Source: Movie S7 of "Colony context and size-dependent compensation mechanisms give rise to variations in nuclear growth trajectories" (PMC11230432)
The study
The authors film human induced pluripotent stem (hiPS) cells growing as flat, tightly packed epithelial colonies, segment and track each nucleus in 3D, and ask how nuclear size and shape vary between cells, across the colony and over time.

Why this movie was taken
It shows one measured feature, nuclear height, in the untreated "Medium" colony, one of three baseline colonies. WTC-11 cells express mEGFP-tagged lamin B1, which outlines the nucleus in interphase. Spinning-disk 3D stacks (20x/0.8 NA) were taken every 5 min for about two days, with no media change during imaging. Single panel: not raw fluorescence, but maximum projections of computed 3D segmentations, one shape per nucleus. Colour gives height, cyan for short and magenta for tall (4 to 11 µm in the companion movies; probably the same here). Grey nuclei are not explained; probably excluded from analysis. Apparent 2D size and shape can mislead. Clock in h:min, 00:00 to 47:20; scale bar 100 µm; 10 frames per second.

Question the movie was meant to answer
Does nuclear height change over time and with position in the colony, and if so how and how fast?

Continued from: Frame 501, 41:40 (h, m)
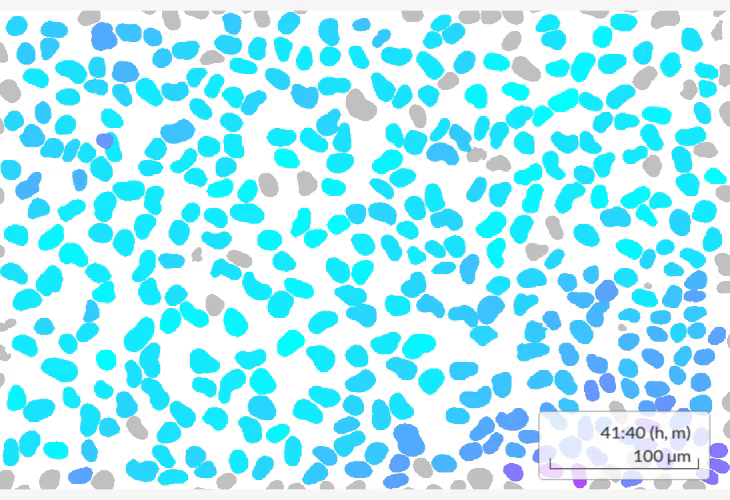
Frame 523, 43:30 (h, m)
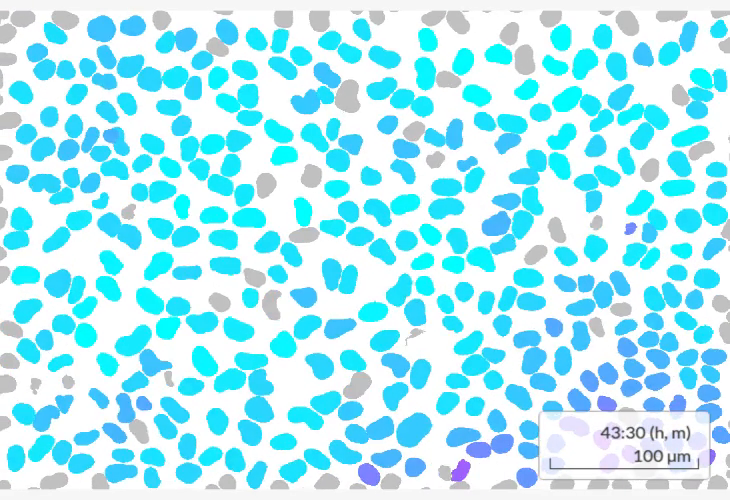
The taller corner stays crowded rather than relaxing fully, while division continues through the sheet. At its inner edge, nuclei fragment by 42:00 and leave a gap flanked by a few very tall nuclei. The paired fluorescence shows at least two mitotic cells side by side in that gap, so rounding cells are squeezing their neighbours there. By 42:55 smaller, moderately tall nuclei, the daughters, occupy it. The rising interior patch mostly lowers again, so its link to the corner was temporary. Nearby landmarks barely move, giving no sign of a broad inward pull.

In the flat interior above this corner, one nucleus vanishes between 42:35 and 42:55, and two small pieces flank its site at 43:30, fitting mitosis. One is scored and one is not; the scored piece's extreme height may be unreliable while its lamina reforms. A second nucleus turns ragged at 43:10 and is gone by 43:30, also entering mitosis. A neighbour becomes taller alongside it, consistent with squeezing by a rounding mitotic cell, though the neighbour's own growth could contribute.

The older tall corner stays near its low, at about 5.1 µm, without bunching.

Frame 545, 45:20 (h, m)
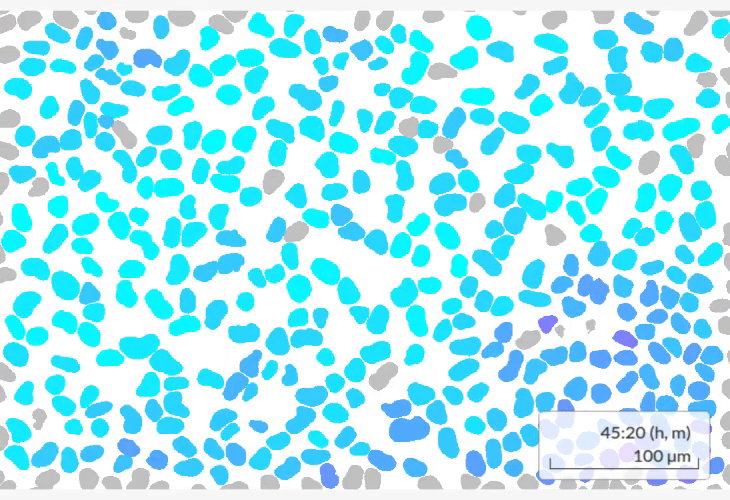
The colony keeps dividing, and the sequence of changes now ties division more closely to brief height rises in neighbouring cells. At the edge of the flat interior, a large nucleus disappears by 43:50, leaving a gap. The neighbours lining that gap rise to a peak at 44:05, and by 44:25 two small pieces, one scored and one not, lie at the vanished nucleus's site as those neighbours lower. This fits a rounding mitotic cell squeezing them, then easing as it divides. A second interior nucleus is intact at 44:45, perforated at 45:00 and gone by 45:20, consistent with rapid lamina breakdown.

The taller corner's most extreme heights ease after about 44:25, but moderately tall, crowded nuclei reach farther into the interior by 45:20. There, two small unscored pieces sit in a fresh gap between two very tall nuclei, probably another division. Rounding may therefore explain local peaks, while the broader rise more likely reflects sustained crowding. Daughters filling gaps in the lower interior also appear moderately tall.

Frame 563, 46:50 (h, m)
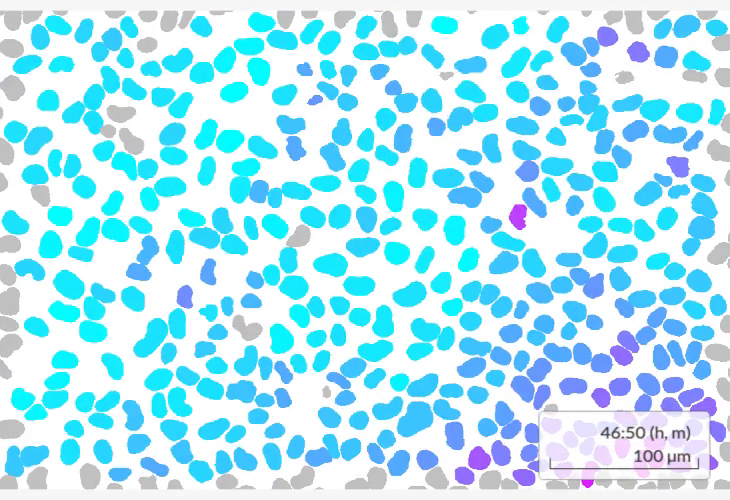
The colony's more crowded half is growing taller again while the flat interior keeps dividing. In the taller corner, nuclei at the field edge become extreme by 45:50, then tall ones appear farther inward through 46:50, reversing the recent easing. They look narrow and closely packed, and their volume in the companion map does not fall, so crowding or contraction could drive this; division alone is less likely to raise so many neighbours together.

In the flat half, one nucleus shows height rising before lamina loss: low at 45:20, taller at 45:35, ragged at 45:50 and gone by 46:05. In the paired fluorescence its envelope folds and brightens, then disperses, so height rises as the cell rounds into mitosis. A neighbour fragments at 46:20, and by 46:35 has left a gap whose bordering nuclei grow taller by 46:50, again consistent with squeezing. Nearby, a nucleus reduced to a scrap at 46:05 is followed by two small pieces at 46:35, scored by 46:50.

The other corner of the crowded half also heightens, by almost 1 µm, with two very tall nuclei beside a gap that holds a mitotic cell, so division contributes there. The older tall corner across the colony does not share this and stays flat. The isolated extreme nucleus farther in is a real nucleus with a crumpled envelope beside another mitotic cell and bright debris, probably itself about to divide.

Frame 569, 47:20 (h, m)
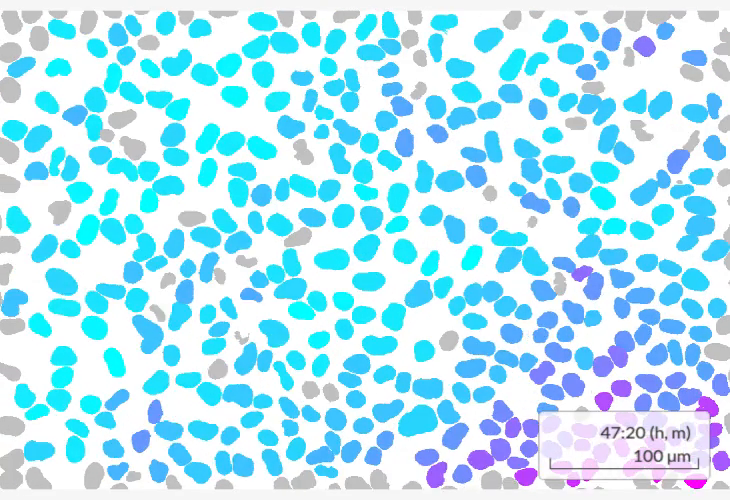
The taller corner ends the movie still heightening, while the flatter half continues to divide. Nuclei along that corner's field edge become more extreme by 47:20 and stay narrow and crowded, favouring sustained crowding or contraction.

Farther in, the isolated extreme nucleus is in scraps at 46:55, and small pieces lie near its site by 47:20. The paired fluorescence shows its lamin dispersing around a chromosome mass from 47:00, so its height was mitotic rounding just before the lamina came apart. In the flatter half's lower gap, two pieces at 46:55 become a compact pair while bordering nuclei lower, as expected if squeezing eases after division. Nearby, a C-shaped nucleus is ragged by 47:00 and gone by 47:05; the fluorescence shows it in mitosis, separating by 47:15.

Some nuclei vanish or lose their score for only 5 to 10 minutes and return intact, so brief absences are probably segmentation or tracking lapses.

Over two days, height varied with position, but the pattern reversed: spreading lowered it for many hours, crowding from bursts of division and local contraction shifted it over hours, and single dividing or dying cells probably added rises lasting less than an hour in their neighbours.

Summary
Human iPS cells form an epithelial sheet in which each nucleus's height depends on its volume and on how far its cell spreads or is squeezed. At 00:00 about 180 nuclei are mostly intermediate in height, short at much of the margin and tallest in one flank. A burst of divisions packs the colony and the interior stands taller by 5 to 6 h, then flattens by 12 h as the colony spreads and nuclei broaden, move apart and grow. By 18 h the pattern has reversed, with a flat interior inside taller flanks. A second burst of divisions at 18 to 21 h raises height again for a few hours. Flattening then reaches one flank by 29 h, and the sheet outgrows the field. A third, looser burst follows from about 32 to 38 h without a clear field-wide rise. Groups of neighbours also rise and relax within about an hour: one at 9 to 10 h is probably a local contraction, whereas those at 13 h and 40:40 surround dying cells. From 44 h one crowded half heightens again and is still rising at 47:20.

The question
Yes: nuclear height changes with both time and position, at several rates. If the companion 4 to 11 µm scale applies, mean height goes from about 7.6 µm at 00:00 to 8.0 at 5 to 6 h, 6.2 at 16 to 18 h, 6.6 at 21 h, 5.4 at 29 h and 4.9 at 38 to 41 h, then back to 5.4 at 47:20. Local groups change within an hour and single nuclei within 15 to 30 minutes. Position matters without a fixed rule: margin nuclei are about 1 µm shorter than the interior at 00:00, but by 14 to 18 h height falls with distance from the margin. Packing is a steadier guide, with tighter neighbours taller throughout, although the link is weak at times after 30 h. Nuclear volume, from the companion map, rises and falls with each burst of division while height keeps falling, so the slow flattening is mainly a change of shape. The large colony's median also falls, to about 5 µm by 28 to 36 h, and later rises. The margin leaves the field by about 29 h, so centre-to-edge comparison weakens afterwards. Cell shape and force are not shown, so mechanical causes remain inferred.

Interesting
Dividing cells briefly lift their neighbours. Across 113 division-like events in this movie, nuclei within about 20 µm rise by about 0.5 µm relative to farther ones, peak 15 to 25 minutes after the nucleus was last seen, and return by about 45 minutes; random places show nothing. Mitotic rounding is known to deform adjacent epithelial cells (PMC4696517). I am confident of the timing, less so of the force; blocking rounding while imaging a membrane marker would test it.

One nucleus about 25 µm across loses its envelope at 33:50 and divides after about 80 minutes, roughly twice the usual time. Its two large daughters fragment together from about 40:35, and surrounding nuclei rise from about 5.1 to 6.6 µm as they close in. The death is clear in the paired bright-field; that the parent was polyploid is a guess. DNA content and chromosome imaging would decide.

Divisions come in bursts about 15 h apart (near 5, 20 and 35 h), and neighbours often divide within half an hour of each other. Shared ancestry or recovery from plating could synchronise them; confidence in the bursts is high and in the cause low. Lineage tracing with a cell-cycle reporter would separate these.

